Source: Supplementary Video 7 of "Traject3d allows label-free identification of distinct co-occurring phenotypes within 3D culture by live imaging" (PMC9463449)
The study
Single human prostate cancer cells (PC3 and PC3-derived sublines) are plated on a thin Matrigel coating in medium with 2% Matrigel. Label-free phase-contrast images are taken hourly (10x). Tracked objects are assigned by size, shape and movement to states lettered A-P; recurring sequences of states are grouped into numbered trajectories.

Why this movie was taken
It animates trajectory 7, one of 23. Clock at lower left, 1 to 96 hrs. Panels, left to right: (1) motif, letter height giving the proportion of objects in each state, in 12 h intervals; (2) PCA map of the states, drawn as representative outlines, with lines for transitions between states and circles for staying in one, greyscale showing proportion; (3) phase-contrast of the computationally selected representative spheroid, its outline coloured by current state, colours matching the letters; (4) Area, Displacement and DistanceTraveled against frame number. No fluorescent marker; no scale bar is visible. The representative spheroid's subline and treatment are not stated.

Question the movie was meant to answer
How do state, shape, size and movement change over time in objects of this trajectory?

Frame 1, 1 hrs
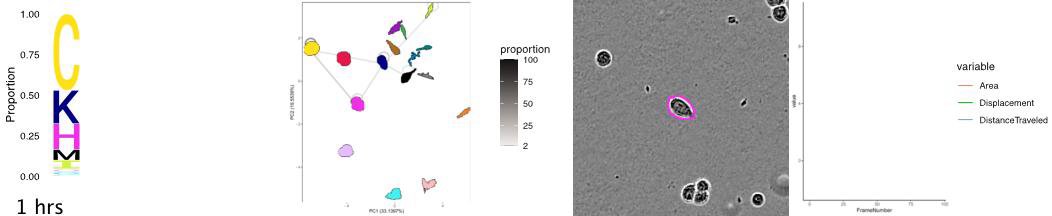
PC3 cells are prostate cancer cells with metastatic origins, settled here on a thin bed of Matrigel, a laminin- and collagen IV-rich basement-membrane extract, with more of it diluted in the medium. In such cultures, integrins grip the matrix, cadherin junctions can hold daughter cells together, and actomyosin tension tends to round a cell or cluster while actin-driven protrusion stretches it and lets it crawl. A single cell can therefore divide into a compact spheroid, spread, invade or switch between these behaviours. The experiment asks in what order objects on trajectory 7 change shape, size and movement over four days.

At 1 hr the population is mostly compact. In the first 12 h interval about half the objects are in state C, drawn as a nearly round outline, with K and H making up most of the rest and elongated states rare. Transitions mainly link these compact forms, so cells probably adjust their shape as they attach without committing to long protrusions. The representative is in state H: a small oval body tapering at one end, suggesting early polarity or uneven adhesion, though phase contrast cannot show whether it is one cell or a fresh doublet. Nearby objects are rounded, some already clustered. The growth and movement traces are still empty.

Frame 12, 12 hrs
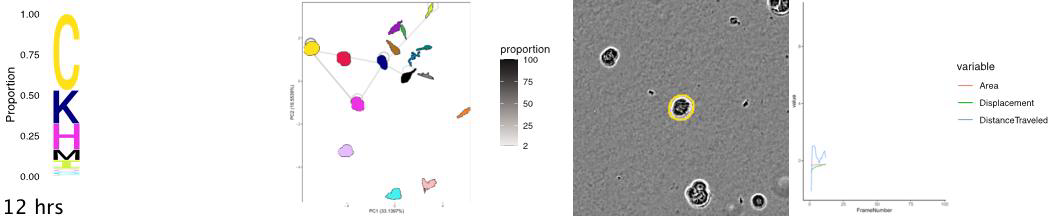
The representative has rounded up and probably divided, with the daughters staying together. It switches from H to C at 2 hrs while a short tip remains, and by 3 hrs the taper has retracted into a compact form, probably as actomyosin tension in the cortex overcame weak adhesion at the tip. At 7 hrs it is almost perfectly round with a bar across its middle, suggesting a metaphase plate. An hour later it has two lobes on either side of a cleft, as expected from cytokinesis. If so, it was most likely a single cell at 1 hr. Without a DNA marker, a rearranging doublet remains possible.

By 10–12 hrs the lobes have merged into one rounded outline, probably through cell–cell adhesion and cortical tension, so C persists through the apparent division. Measured against fixed debris the body has hardly moved, so this is reshaping in place, not migration. A round neighbouring cell shows a similar change, from a smooth disc at 8 hrs to a cleft doublet at 9 hrs, and the nearby cluster pulls its separate bulges into a tighter mass. The plotted DistanceTraveled rises and falls in ways the other trajectories' plots share (peaks near 3 and 11 hrs), so these peaks probably come from the whole plate shifting rather than from cells crawling.

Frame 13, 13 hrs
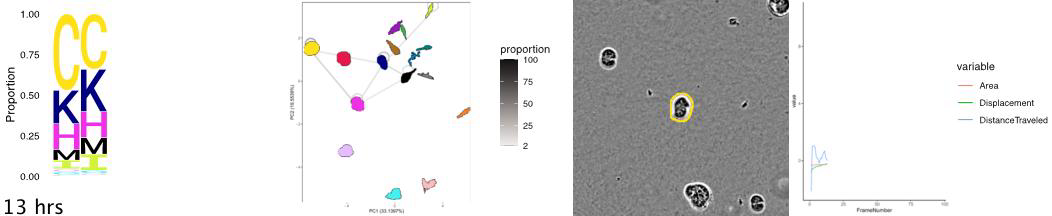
Across trajectory 7, objects start to lose their roundness in the second 12 h interval. State C falls from nearly half of objects to about a third, while K (slightly oval) rises from about a fifth to a quarter. The tapered M and elongated I states also gain share, and H hardly changes. Cells have probably built firmer integrin adhesions to the matrix by now, letting actin-driven protrusion pull against the cortical tension that kept them round. Division could also contribute, since a fresh doublet is naturally oval. The new proportions summarise the whole interval, so they do not mean a sudden switch within this hour.

The representative shows only a mild version of this: its body lengthens into an oval with a faintly lobed interior but remains in C. That fits two daughters settling side by side, though a shape fluctuation is equally possible. Its outlined area is about the same as an hour earlier and its position against fixed debris is unchanged, giving no sign of rapid growth or migration.

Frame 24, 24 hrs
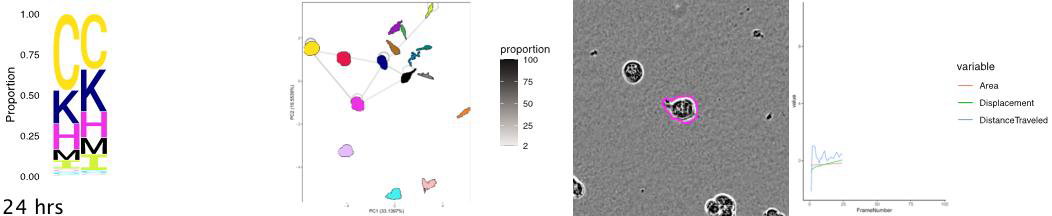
The representative has begun to crawl and has reached a small particle nearby. Against fixed debris it sits still until 18 hrs, then moves almost one body width by 23–24 hrs, while the particle stays in place until contact: the cells go to the particle. Integrins on the laminin-rich matrix probably give the leading side its grip. State C lasts until 19 hrs, when the body tapers toward the particle.

At 20 hrs the outline takes in the particle through a narrow neck and the state becomes K. It is H at 21 hrs, an irregular state at 22 hrs and H again at 23–24 hrs. The body stays compact, so these hourly switches partly reflect the outline joining body and particle. A short protrusion may have touched the particle, perhaps a cell fragment, and the body then closed up behind it; phase contrast cannot separate this from sticking on arrival. At 23 hrs a hair-thin process also shows on the opposite side, an early sign of protrusion at both poles.

The nearby doublet shows a sharp cleft at 22 hrs and is round again by 24 hrs, without leaving its place, consistent with its cells rotating or recompacting.

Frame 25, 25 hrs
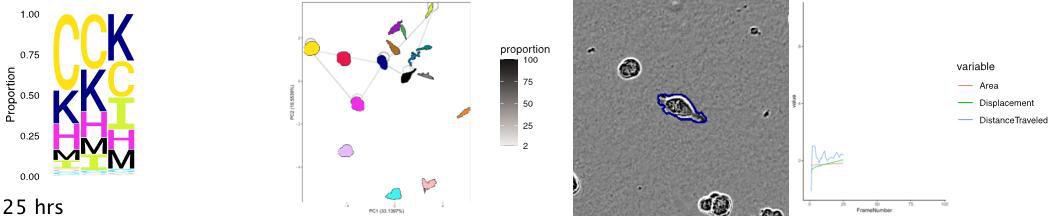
Elongation now takes over across trajectory 7. In the third 12 h interval K replaces C as the commonest state, at a bit over a quarter of objects. C drops from about a third to a fifth, while the elongated I roughly doubles to nearly a fifth. M edges up and H shrinks, so the trend of the second interval continues but now reaches beyond mild ovals. Adhesion and protrusion are probably overcoming cortical tension in more cells, though these proportions again summarise the whole interval.

The representative makes a matching change within one hour. Its rounded body stretches into a spindle, with one tip on the side of the particle and a broader tip opposite, on the side where the hair-thin process showed at 23 hrs, and its state goes from H to K. The particle may lengthen the first tip in the outline, but the opposite tip suggests real bipolar protrusion, probably actin-driven and anchored by integrins. Its outlined area is almost the same as at 24 hrs and its body has stopped moving, so this is reshaping rather than growth or migration. The nearby spheroid stays round, so the stretching is not shared by every neighbour.

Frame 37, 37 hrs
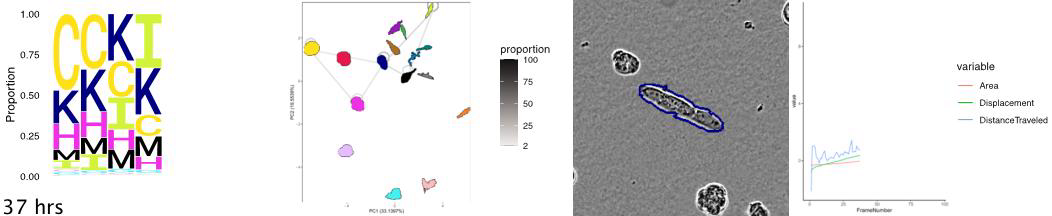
The representative turns its spindle into a long rod, in line with the rest of trajectory 7. One end runs out first, as a thin tail by 26 hrs (state M for that hour, K at 27–29 hrs). The opposite end then lengthens, so that by 30–33 hrs the body is slender and mostly in state I. Integrin-anchored, actin-driven protrusion at both ends probably stretches it: length nearly doubles while mean width hardly changes, and its centre stays almost in place. A dark particle, probably the one met earlier, is left on the flank as the tip extends beyond it.

Cells inside also round up. A sharply bounded round cell stands out at 28 hrs and another in mid-rod at 32 hrs, each gone an hour later; this fits brief mitotic rounding, though no division is resolved. The rod therefore holds more than one cell and stays long while one rounds. Its state flickers hourly between I and K (K at 32, 34–35 and 37 hrs, I at 33 and 36 hrs), so it sits near the border between them rather than shortening for good.

The outlined area has about doubled since 25 hrs, through growth or flattening. Neighbouring clusters become lumpy but stay compact.

In the fourth 12 h interval, I leads at about a third of objects, K holds near 30%, and C and H shrink, so strong elongation is now common.

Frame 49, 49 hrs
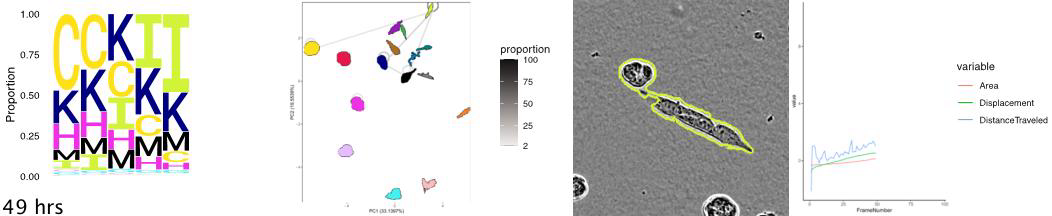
The elongated representative grows into contact with a round neighbouring spheroid. It is in state I from 38 hrs while its ends remodel: blunter at 41 hrs, with an irregular projection toward the neighbour at 43 hrs, and smooth again at 45 hrs. This suggests protrusions that form and retract, probably driven by actin turnover and uneven integrin anchorage. From about 44 hrs the far end often draws out, and it is sharply pointed by 48–49 hrs. The rod has lengthened by about a quarter since 37 hrs with little change in width.

The neighbour has hardly moved over the first two days but has grown from a single round cell into a spheroid more than twice as large in outline. The gap was therefore closed mainly by the rod's earlier crawl and its lengthening, with the neighbour's growth helping.

At 49 hrs one outline joins the two through a narrow neck and its area jumps by about 40%. A thin protrusion has probably touched the neighbour, which stays round, so this is contact or joined segmentation, not shown fusion. The plotted Area shows no such step, so the smooth traces describe the trajectory as a whole rather than this object.

In the fifth 12 h interval, I reaches about half of objects, K falls to roughly a quarter, and C and H become minor. Elongation is therefore becoming the prevailing form, although joined outlines could inflate it.

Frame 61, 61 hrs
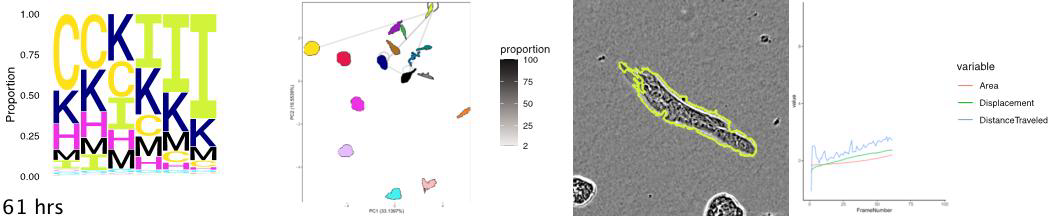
The rod takes in the round neighbour as a multicellular piece. The first contact is tentative: joined at 49 hrs, the two stand apart at 50 hrs, as the rod's tip blunts and draws back, and a narrow neck links them again at 51 hrs. By 52–53 hrs the bridge has broadened and the neighbour is no longer a sphere. A small round bud beside it at 53–54 hrs is gone by 55 hrs. At 54–56 hrs a thin process points outward from the neighbour's far side, in line with the rod, and by 57 hrs the neighbour has stretched along that axis. At 61 hrs one longer, thicker body remains, with a thin irregular projection at the joined end. New cadherin junctions and actomyosin pulling probably draw the cells into line; nothing here shows their membranes fusing.

Single cells round up within the merging body, one with a bright rim at 57 hrs and one bulging from the flank at 60 hrs, each lost an hour later. They may be mitotic, but no division is resolved.

State I persists throughout. The outlined area is about 60% larger than the rod alone at 48 hrs, and the neighbour accounts for most of that gain. The trajectory's Area trace still rises smoothly.

In the sixth 12 h interval, I reaches nearly two-thirds of objects and K falls below a fifth. Merging may contribute to elongation elsewhere, but the proportions cannot show this.

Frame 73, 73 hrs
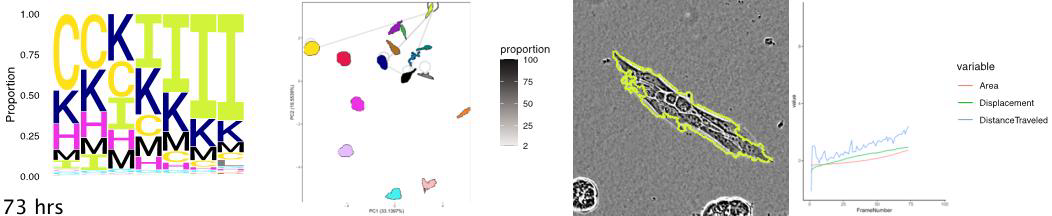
The merged body now holds together as one long multicellular strand and keeps remodelling its ends. The projection at the joined end has shortened by 63 hrs. Through 65–71 hrs the strand bends slightly while its tips alternate between blunt and pointed, and by 73 hrs both ends are drawn out and sharp. Opposing traction, probably from integrin-anchored protrusion at each end, would keep it taut, while cadherin junctions probably hold the cells between. It never pulls apart or rounds up, which supports lasting integration of the neighbour.

Its outlined area grows by about a quarter over the interval, mostly as added length; mean width is little changed by 73 hrs. Bright cell boundaries multiply inside, and by 71–73 hrs several rounded profiles stand out in the middle. These could be cells rounding for division, cells piled on one another, or vacuoles; no division is shown. More cells in the same strand would explain its growth, while nearby spheroids stay round.

In the seventh 12 h interval, I levels off at about two-thirds and K shrinks further, with minor states gaining a little. Elongation has therefore stopped spreading and is mostly being maintained.

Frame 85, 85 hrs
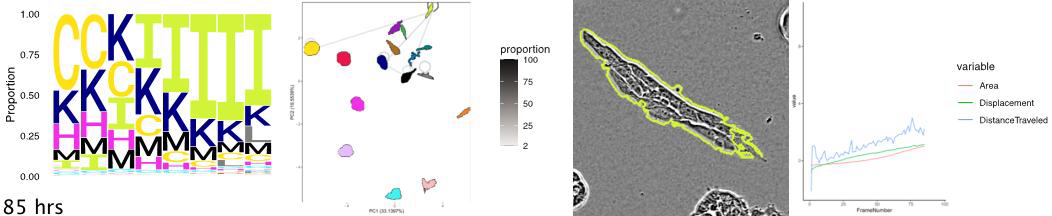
The strand keeps its long axis while the cells at its ends keep rearranging. One end blunts at 75 hrs, and at 76–77 hrs the opposite end carries a rounded profile, probably a cell that lost traction or rounded up, perhaps for division. That end is pointed again by 79 hrs. At 80 and 83 hrs its leading portion is joined to the rest by a narrow waist, and between them, at 81–82 hrs, it is blunt. The whole strand shortens at 82 hrs and regains its length within one to two hours, so the ends probably pull out, slip and re-anchor as adhesions turn over. State I persists, so this does not undo the strand's elongation.

Rounded profiles keep appearing inside, including a large one on the flank at 79 hrs and a small group in the middle at 84 hrs. By 85 hrs they are less distinct and bright boundaries run lengthwise, suggesting cells packed side by side. The outlined area is nearly 30% larger than at 73 hrs. Nearby spheroids remain compact.

In the eighth 12 h interval, I slips to somewhat over half of objects while the irregular L rises to about a tenth. Some objects may be growing more uneven edges through protrusion or cell–cell contact, though segmentation of ragged borders could contribute. DistanceTraveled peaks near 76 hrs, but other trajectories' plots peak at the same hour, so this is probably a plate-wide shift rather than a burst of crawling.

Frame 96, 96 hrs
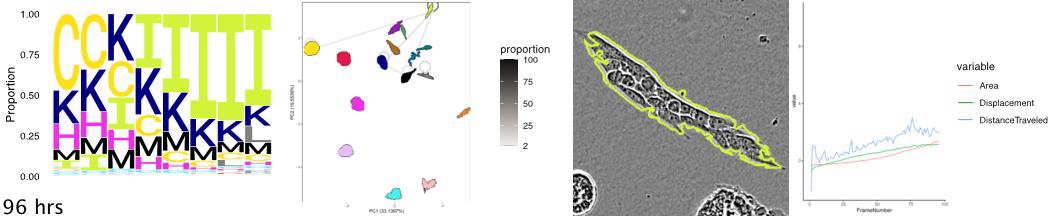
The strand finishes the four days still elongated and in state I, although its cells keep changing shape and position inside it. A pair of rounded profiles bulges from one flank at 87 hrs and is no longer distinct at 88–89 hrs. This could be a brief mitotic rounding or cells shifting in depth, but no division is resolved. By 96 hrs the lengthwise boundaries of 85 hrs have given way to rounder, cobbled profiles, so the cells need not stay stretched for the strand to stay long. Cell–cell adhesion and traction at the ends probably hold its shape.

One flank stays smooth, while the other grows ragged with short projections, suggesting uneven local protrusion, though segmentation exaggerates the edge. The ends still blunt and re-extend.

The strand's outlined area is about a tenth larger than at 85 hrs and roughly twelve times that of the body at 1 hr, including the neighbour it took in. For the trajectory as a whole, Area keeps rising as Displacement levels off, consistent with continued growth and little further net relocation. Overall, trajectory 7 runs from compact C through K to sustained I, with I still somewhat over half of objects in the last interval.

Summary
PC3-lineage cells on thin Matrigel probably balance actomyosin tension and cell–cell adhesion, which favour rounding, against integrin-anchored protrusion, which favours stretching. In trajectory 7, the balance shifts from round to long. Other PC3 3D cultures follow a similar course: single cells form spherical aggregates that protrude and then elongate into chains (PMC7955138).

The representative begins as a small tapered body (1 hr), rounds by 3 hrs and probably divides at 7–8 hrs, with the daughters staying together. It stays put until 18 hrs, crawls almost one body width to a stationary particle by 24 hrs, becomes a spindle at 25 hrs and a rod by 30–33 hrs, lengthening at nearly constant width. At 49 hrs it touches a round neighbour that had hardly moved, separates for an hour, rejoins, and by 61 hrs a single longer body remains. This multicellular strand stays elongated to 96 hrs while its tips blunt and re-extend and cells inside it round up for an hour or so at a time.

Across the trajectory, C begins at about half of objects, K leads at 25–36 hrs, and I then rises to about two-thirds by 61–84 hrs before slipping to somewhat over half. Spheroids near the representative stay compact, apart from the one it took in, so elongation is not uniform within the field.

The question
The movie answers this partly. The order of states is clear: compact C gives way to K and then sustained I, as the motif columns show. The representative follows it with detours: C at 2–19 hrs, short spells in K, H, M and an irregular state at 20–29 hrs, alternating I and K at 30–37 hrs, then I throughout. Its outlined area grows about twelvefold, helped by the incorporated neighbour.

Movement is less clear. The trajectory's Area rises gently and steepens later; Displacement climbs from the start and levels off after about 80 hrs. These smooth traces miss the representative's 40% jump in outlined area at 49 hrs, so they describe the group. DistanceTraveled drifts upward, but its sharp peaks (near 3, 11, 31 and 76 hrs) recur in other trajectories' plots and so are probably plate-wide shifts, not cell behaviour. Units are not shown, and one representative of unstated subline and treatment cannot reveal the cause or the variation between objects.

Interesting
1. The rod incorporates a round neighbour at 49–61 hrs, after lengthening toward it. Elongated structures may grow by recruitment as well as division. I am fairly confident of joining, but not of its mechanism. PC3 cells make N-cadherin contacts that aid collective movement in Matrigel although they lack α-catenin (PMC3554680), so such contacts are plausible but may be loose. Mixing two fluorescently labelled populations, with and without blocking N-cadherin, would separate joining from membrane fusion.

2. The strand stays long while cells inside it round up, as at 28, 32, 57, 60, 79 and 87 hrs, and while cobbled cells fill it at 96 hrs. Its shape may therefore be held collectively, by end traction and cell–cell adhesion. The rounding is visible, but the explanation, and whether it is mitotic, are tentative. Membrane and nuclear markers, traction imaging and laser cutting of one tip could test it.

3. From 49 hrs to the end the state map shows a direct link between round C and elongated I. Round objects may join long ones, as the neighbour does here, or some objects may round up abruptly; tracking or segmentation errors, such as the outline joining, parting and rejoining at 49–51 hrs, could also produce it. Confidence is low, since the link's direction is unclear. Inspecting the raw images for each C–I switch, then imaging with a nuclear marker, would distinguish these.

